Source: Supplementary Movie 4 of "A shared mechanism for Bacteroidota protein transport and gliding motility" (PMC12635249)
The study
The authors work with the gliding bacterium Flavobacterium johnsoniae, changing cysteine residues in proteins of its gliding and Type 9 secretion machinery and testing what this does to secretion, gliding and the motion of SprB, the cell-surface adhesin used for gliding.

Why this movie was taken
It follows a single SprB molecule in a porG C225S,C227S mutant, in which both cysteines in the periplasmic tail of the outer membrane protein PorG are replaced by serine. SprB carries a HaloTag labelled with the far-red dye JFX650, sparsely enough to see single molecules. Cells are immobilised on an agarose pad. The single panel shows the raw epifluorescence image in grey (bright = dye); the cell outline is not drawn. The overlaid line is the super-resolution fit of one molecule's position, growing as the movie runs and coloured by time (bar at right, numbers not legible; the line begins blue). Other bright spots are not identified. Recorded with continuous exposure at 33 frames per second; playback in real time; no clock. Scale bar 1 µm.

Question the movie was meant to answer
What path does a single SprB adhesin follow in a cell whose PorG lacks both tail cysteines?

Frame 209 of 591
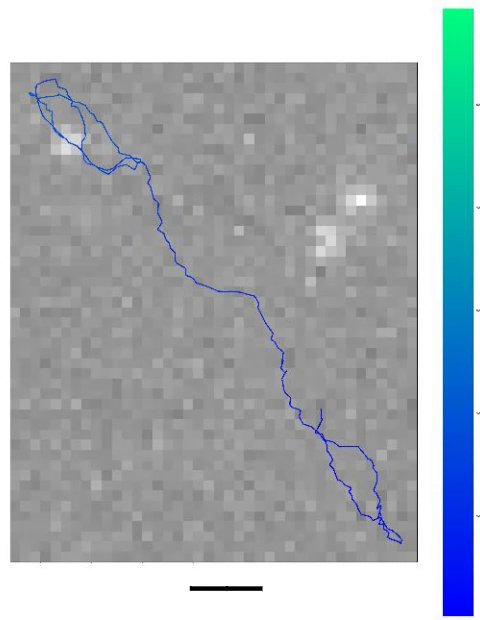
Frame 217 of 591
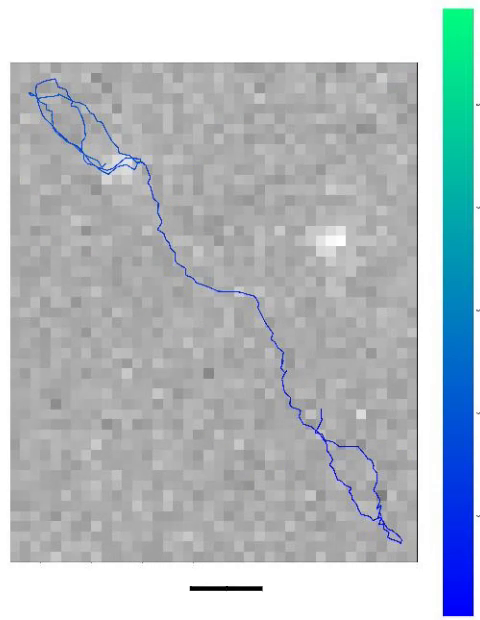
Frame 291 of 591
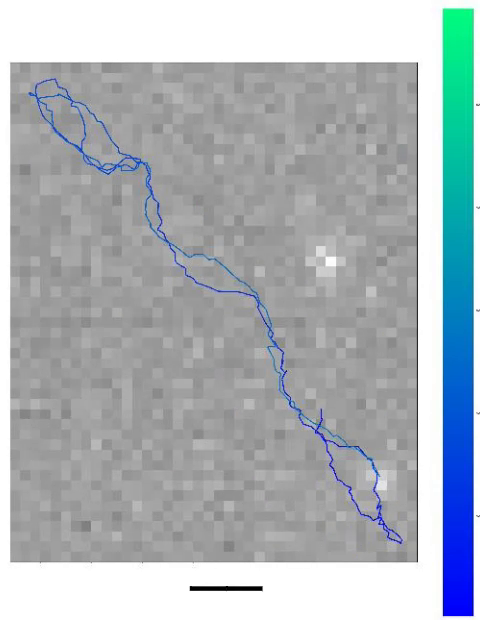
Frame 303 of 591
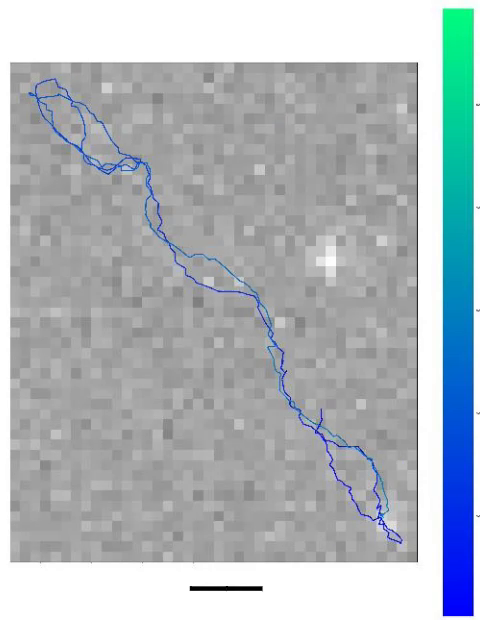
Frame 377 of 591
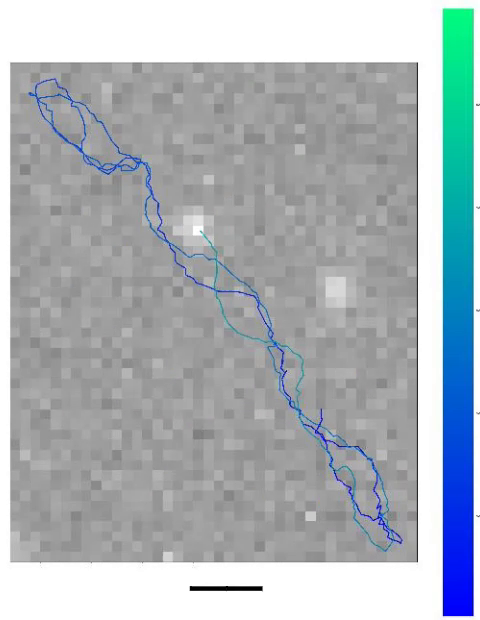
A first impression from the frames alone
One SprB adhesin reverses repeatedly away from the cell poles without losing speed. The tracked SprB turns back short of a pole near frames 174, 442, 489, 504 and 560, and tentatively 588. It then runs on at about 2 to 3 µm/s. The notes cite about 0.07 mid-cell U-turns per minute for wild type (PMC9870892), so five in 18 s is far more. Keeping speed through the turn fits a carrier switching between oppositely moving strands better than stalled motors. The molecule may have been chosen because it reverses, and the published rate came from antibody-labelled gliding cells, so the link to PorG's tail cysteines is inference.

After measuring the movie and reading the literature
One gliding adhesin turns back before cell ends
In one bacterium with an altered gliding and secretion protein (PorG), one surface adhesin turned back clearly short of the cell end four times in 18 seconds and ran on at normal speed; the authors chose this movie to show exactly that, so it is real but already reported.

SprB is the adhesin that Flavobacterium johnsoniae carries along helical tracks to glide. Normally it runs to one pole, loops round and returns. The first reader saw that in a porG double-cysteine mutant the tracked molecule repeatedly turns back early and keeps its speed.

First, the limits. This is one molecule in one cell, in a movie chosen to show reversals. The decisive test, a blind reversal rate in mutant and parent, could not be run because crowded spots swap identity. In the few isolated spots I could follow, non-polar turns were 0 of 13 in the parent and 0 of 11 in the same double mutant; a third mutant spot is ambiguous, probably polar. These movies therefore do not show a mutant effect, and the reader's rate of five in 18 s cannot be taken as the mutant's.

The observation itself holds. Tracking the raw spot gave 12 turns: 6 at poles, 4 clearly away from them (frames 173, 442, 489, 560), one borderline (504) and one cut off by the movie's end (588). Axial speed was 2.1-2.7 µm/s before and 1.6-2.4 µm/s after the clear turns, a little lower in three of four. Slow axial motion lasted 0.09-0.24 s, slightly longer than at poles. Brightness was steady and a second spot appeared in only 2 of 591 frames, so swapped molecules are unlikely; raw frames agree.

The mechanism is inferred. The molecule does not simply retrace its path, which argues against a reversing motor. But polar turns show the same sideways shift, so a jump to an opposite strand cannot be told from a strand that loops back early. Three turns cluster within 0.3 µm, but this has a chance probability of 0.025-0.11, and two of five arrivals passed straight through. Depth was not recorded.

The finding is in the source paper. The legend says the movie shows mid-cell reversals. The text reports them in all three porG cysteine mutants, calls them very rare in wild type and suggests perturbed track morphology. Fig. 4h marks them with arrows; Figs 1e and 3e show wild-type tracks without marked reversals. The supplements add no count and the authors declined to give one. The same event, a wild-type rate of 0.07 per minute and the lane-switching idea were published in 2023 (PMC9870892). What is left as new is a set of numbers from a single molecule.

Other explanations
1. Track loop ending early (altered track layout), without any jump. For: 3 turns (173, 442, 489) lie within 0.3 µm on one projected edge; lateral shift resembles a polar turn. A random-position simulation gives such a cluster with P = 0.025 (4 turns), 0.058 (5) or 0.11 (6), so it is only suggestive, and chosen after seeing the data. Against: of 5 arrivals at the site from the pole side 3 turned and 2 passed; both full crossings the other way also passed; a further turn is at mid-cell. About 30%.

2. Occasional wild-type-like U-turn in a hand-picked molecule. This concerns frequency, not mechanism, so its odds are separate from those above. For: U-turns exist in wild type (PMC9870892); the legend advertises reversals; 0 of 11 isolated mutant turns in Movie 3. Against: at 0.07/min about 0.02 turns are expected in 18 s, against 4 clear ones; the authors report an appreciable fraction in all three mutants. About 30% that no mutant effect is needed.

3. Motor or whole-track reversal. For: T9SS rotation can be reversed by GldJ truncation (PMC12239597). Against: the path is not simply retraced. There is no second molecule in this cell to test it. About 10%.

4. Two molecules swapped. Against: steady brightness, almost no second spot. About 2%.

5. Diffusion or drift. Against: directed 2D motion at 2-3 µm/s before and after turns. About 2%. The neighbour spot wanders and could not serve as a drift reference.

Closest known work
Nearest: PMC12635249 (source, opened): same movie, same reversals, same contrast with wild type, attributed to perturbed track morphology, unquantified.

PMC9870892 (opened): mid-cell U-turns of SprB in wild type, about 0.07 per min per SprB, and a model in which lane-switching by SprB produces the U-turn. Same: event and proposed mechanism. Differs: wild type, antibody label, gliding cells, rare.

PMC12239597 (opened): GldJ truncation reverses T9SS rotation; bears only on the motor-reversal rival.

PMC8986121 (opened): passages read contain nothing on mid-cell reversals.

Left as new: only numbers from one molecule (turn positions, nearly unchanged speed, weak clustering of turn sites).

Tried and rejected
Line-tip extraction by frame differencing was too noisy; the raw spot was tracked instead. A first track-to-line fit was uninformative because the line is dense; against newly drawn line the spot lies a median 6 display px (about 0.1 µm) away. Automatic non-polar counts in Movies 1 and 3 failed as rates: 9 wild-type events in 3.71 track-min, 6 C225S in 1.02, 11 C227S in 2.22, 1 double in 0.85, all but one beside another spot. Taken at face value the double mutant (1.2/min) is below wild type (2.4/min), while C225S (5.9/min) and C227S (5.0/min) are above; I trust none of these. The same finder on every fourth frame of Movie 4 recovered turns 173, 442, 489 and 560, so sampling is not the limit. My earlier use of the lateral path change as evidence specifically for strand switching is withdrawn: polar turns show the same shift.

